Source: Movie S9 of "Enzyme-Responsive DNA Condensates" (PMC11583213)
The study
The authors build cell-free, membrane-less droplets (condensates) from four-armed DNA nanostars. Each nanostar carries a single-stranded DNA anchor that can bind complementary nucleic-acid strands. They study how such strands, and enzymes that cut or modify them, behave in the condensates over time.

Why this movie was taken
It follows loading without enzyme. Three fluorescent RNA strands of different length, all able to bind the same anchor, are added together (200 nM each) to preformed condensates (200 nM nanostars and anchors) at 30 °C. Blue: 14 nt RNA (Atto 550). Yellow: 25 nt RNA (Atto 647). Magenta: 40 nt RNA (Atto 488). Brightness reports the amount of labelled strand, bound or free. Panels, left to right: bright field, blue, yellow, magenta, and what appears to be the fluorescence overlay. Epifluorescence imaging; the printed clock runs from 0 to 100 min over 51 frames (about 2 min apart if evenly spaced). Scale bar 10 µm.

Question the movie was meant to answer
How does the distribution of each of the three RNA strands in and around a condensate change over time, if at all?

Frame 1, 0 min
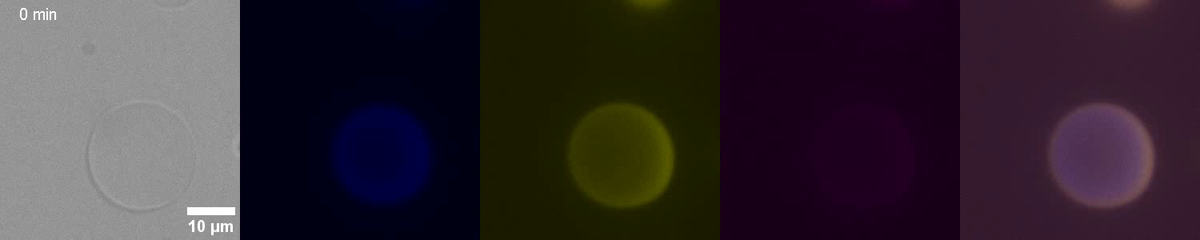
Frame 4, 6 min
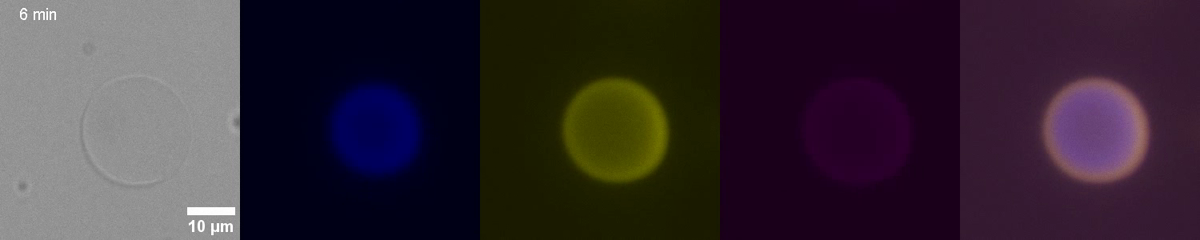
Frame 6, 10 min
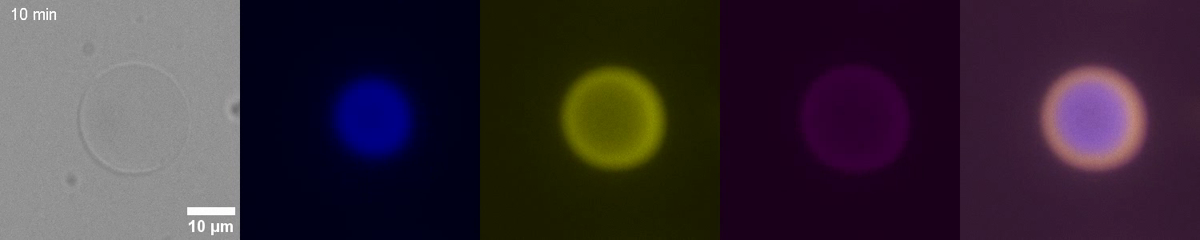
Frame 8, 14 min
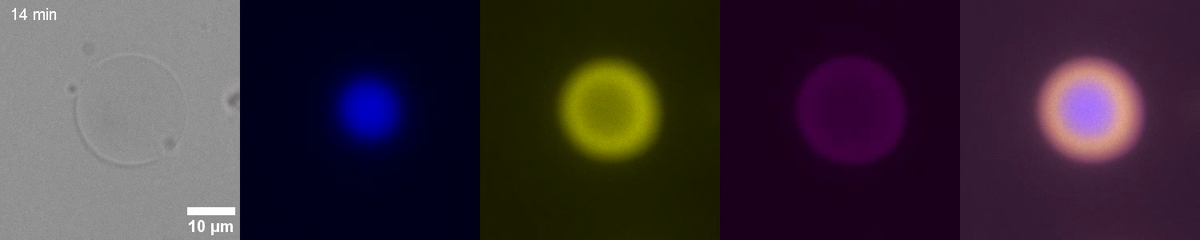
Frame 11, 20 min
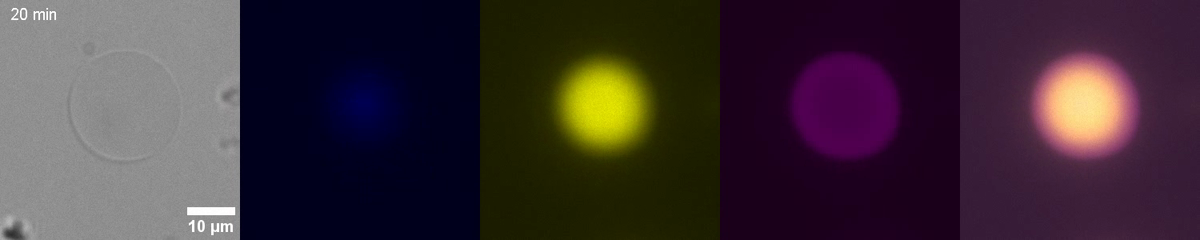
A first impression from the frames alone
The weakest competitor is concentrated in the core before it is expelled. Frames show: the 14 nt core narrows from about 21.5 to 12.5 µm by 14 min while its centre becomes much brighter, although less fluorescent depth alone should dim it. Total 14 nt signal also rises until about 12 min, so uptake contributes. Inference: displaced strands rebind free anchors deeper inside, giving an inward roll-up or overshoot before loss. The advancing stronger binder would thus briefly compress a weaker strand toward the centre instead of simply releasing it outward.

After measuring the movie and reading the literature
Outcompeted RNA briefly gathers in droplet's centre
In one DNA droplet, a short RNA that was being replaced from outside by longer RNAs kept building up in the centre for about two minutes after the droplet as a whole had begun to lose it, which suggests that some of the replaced RNA moved inward first.

Two tests limit this finding. No molecule was tracked, so the source of the core's RNA is inferred. And the key signature, core gain during net loss, did not repeat above the control rate in either of the other two competition movies (0 of 2).

The observation is real. Three RNAs compete for anchors in a DNA droplet. The 14 nt signal narrows from 10.9 to 6.2 µm half-maximum radius in 14 min while its centre brightens from 30 to 169 units, without clipping. After inversion of the projection into shells, the rim never exceeds 4.9 units, but the centre reaches 13.0.

Brightening could be uptake: the total nearly doubles by 12 min. The informative interval is 12 to 14 min. The central 3 µm of the raw image gains 19% while the whole droplet loses 6%. The sign holds in 36 inversion settings, five gammas and 40 of 40 centre jitters. The 25 nt strand does this once too, at 20 to 22 min as the 40 nt strand follows. So this is one interval per strand, for two strands, in 1 of 1 droplet. By 14 to 16 min content inside 6 µm is already falling, and a later 25 nt interval failed the raw-image check.

With either strand alone, narrowing and overshoot are absent and the strict signature occurs in 0 of 114 and 0 of 119 frame pairs. Narrowing with brightening does repeat in S10 and S11, 2 of 2.

If falling total means outward diffusion at the surface, the core's gain must come from the shell. An unfitted model of displacement with local rebinding gives the same order, with 30-54% of core strands previously displaced from the outer region. Yet a model that returns displaced strands to the bath also fills the core, only later, and the movie's timing does not choose between them.

The paper states the enter-then-displace sequence and plots whole-droplet curves in Figure S8, without radial profiles for this experiment; Figure S10 maps the enzyme version. The group's 2022 paper is the nearest system, and overshoot with inward "uphill" flow is known in zeolite and fixed beds. This is a new case of a known kind and an expected consequence of the stated mechanism. Photoactivating rim strands under confocal imaging would decide it.

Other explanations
(a) Bath 14 nt passing through a shell whose anchors are already taken (about 22% as dominant source; surely contributes before 12 min). Against: total falls during 12-14 min. For: a model that sends displaced strands straight to the bath still fills the core, 1-10 min later. The model timing does not decide: total loss at core peak is 16-20% with local release and 25-28% without; the movie gives 5% by central column and about 27% by inverted content within 4 µm at 16 min. The route without local release is physically unrealistic, but brightening alone proves nothing.
(b) Focus or projection (about 4%): loss of overlying shell should dim the centre; blur 0.4-2.0 µm does not change the sign. A focus shift at two separate times is unlikely, not excluded.
(c) Display scaling (about 2%): gamma 0.6-1.6 keeps the sign; a gain change cannot move core and total oppositely.
(d) Dye effects such as energy transfer in the shell (about 2%, not tested): could lower the total without strand loss, which would weaken the flux argument; they would not brighten the core.
(e) Bleaching lowering the total: 14 nt in S3 does not decline over 120 min, illumination may differ. Low.

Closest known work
Nearest in system: PMC9523701 (opened): same group, short strand wave displaced by a longer strand in DNA condensates, confocal, with reaction-diffusion model. Same sequence and mechanism; the model probably contains rebinding implicitly (inference). Differs: normalised profiles, excess strands, displaced strands described as released "back into solution"; its figures and SI could not be viewed.
Nearest in phenomenon: PMC4518250 (opened): ethane in zeolite moves inward against its own gradient and overshoots because of a slower competitor, imaged inside the crystal. Differs in material and in reversible adsorption.
PMC7426449 (opened): weaker oxo-anions overshoot in a fixed bed on displacement by vanadate. 
PMC12373509 (opened): intense invader front in DNA condensates, one strand with swelling.
Left as new: a quantified core gain during net loss for a displaced strand in a DNA condensate, in one droplet.

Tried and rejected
Clipping, display gamma and centre error, blur and smoothing: rejected as the cause. Plain uptake without competitor: rejected for narrowing and overshoot. Repeat of core gain during net loss in S10 and S11: sought and not found above control rate. The 25 nt interval 22-24 min: dropped because uninverted data disagree. Model without local release: not rejected. Inward transfer as the whole cause of brightening: rejected, because uptake dominates early. Filling speed of S3 against S9: dropped, since sizes and start times differ. My earlier model range of 40-54% left out the equal-diffusivity run (30%) and one at 39%; corrected.

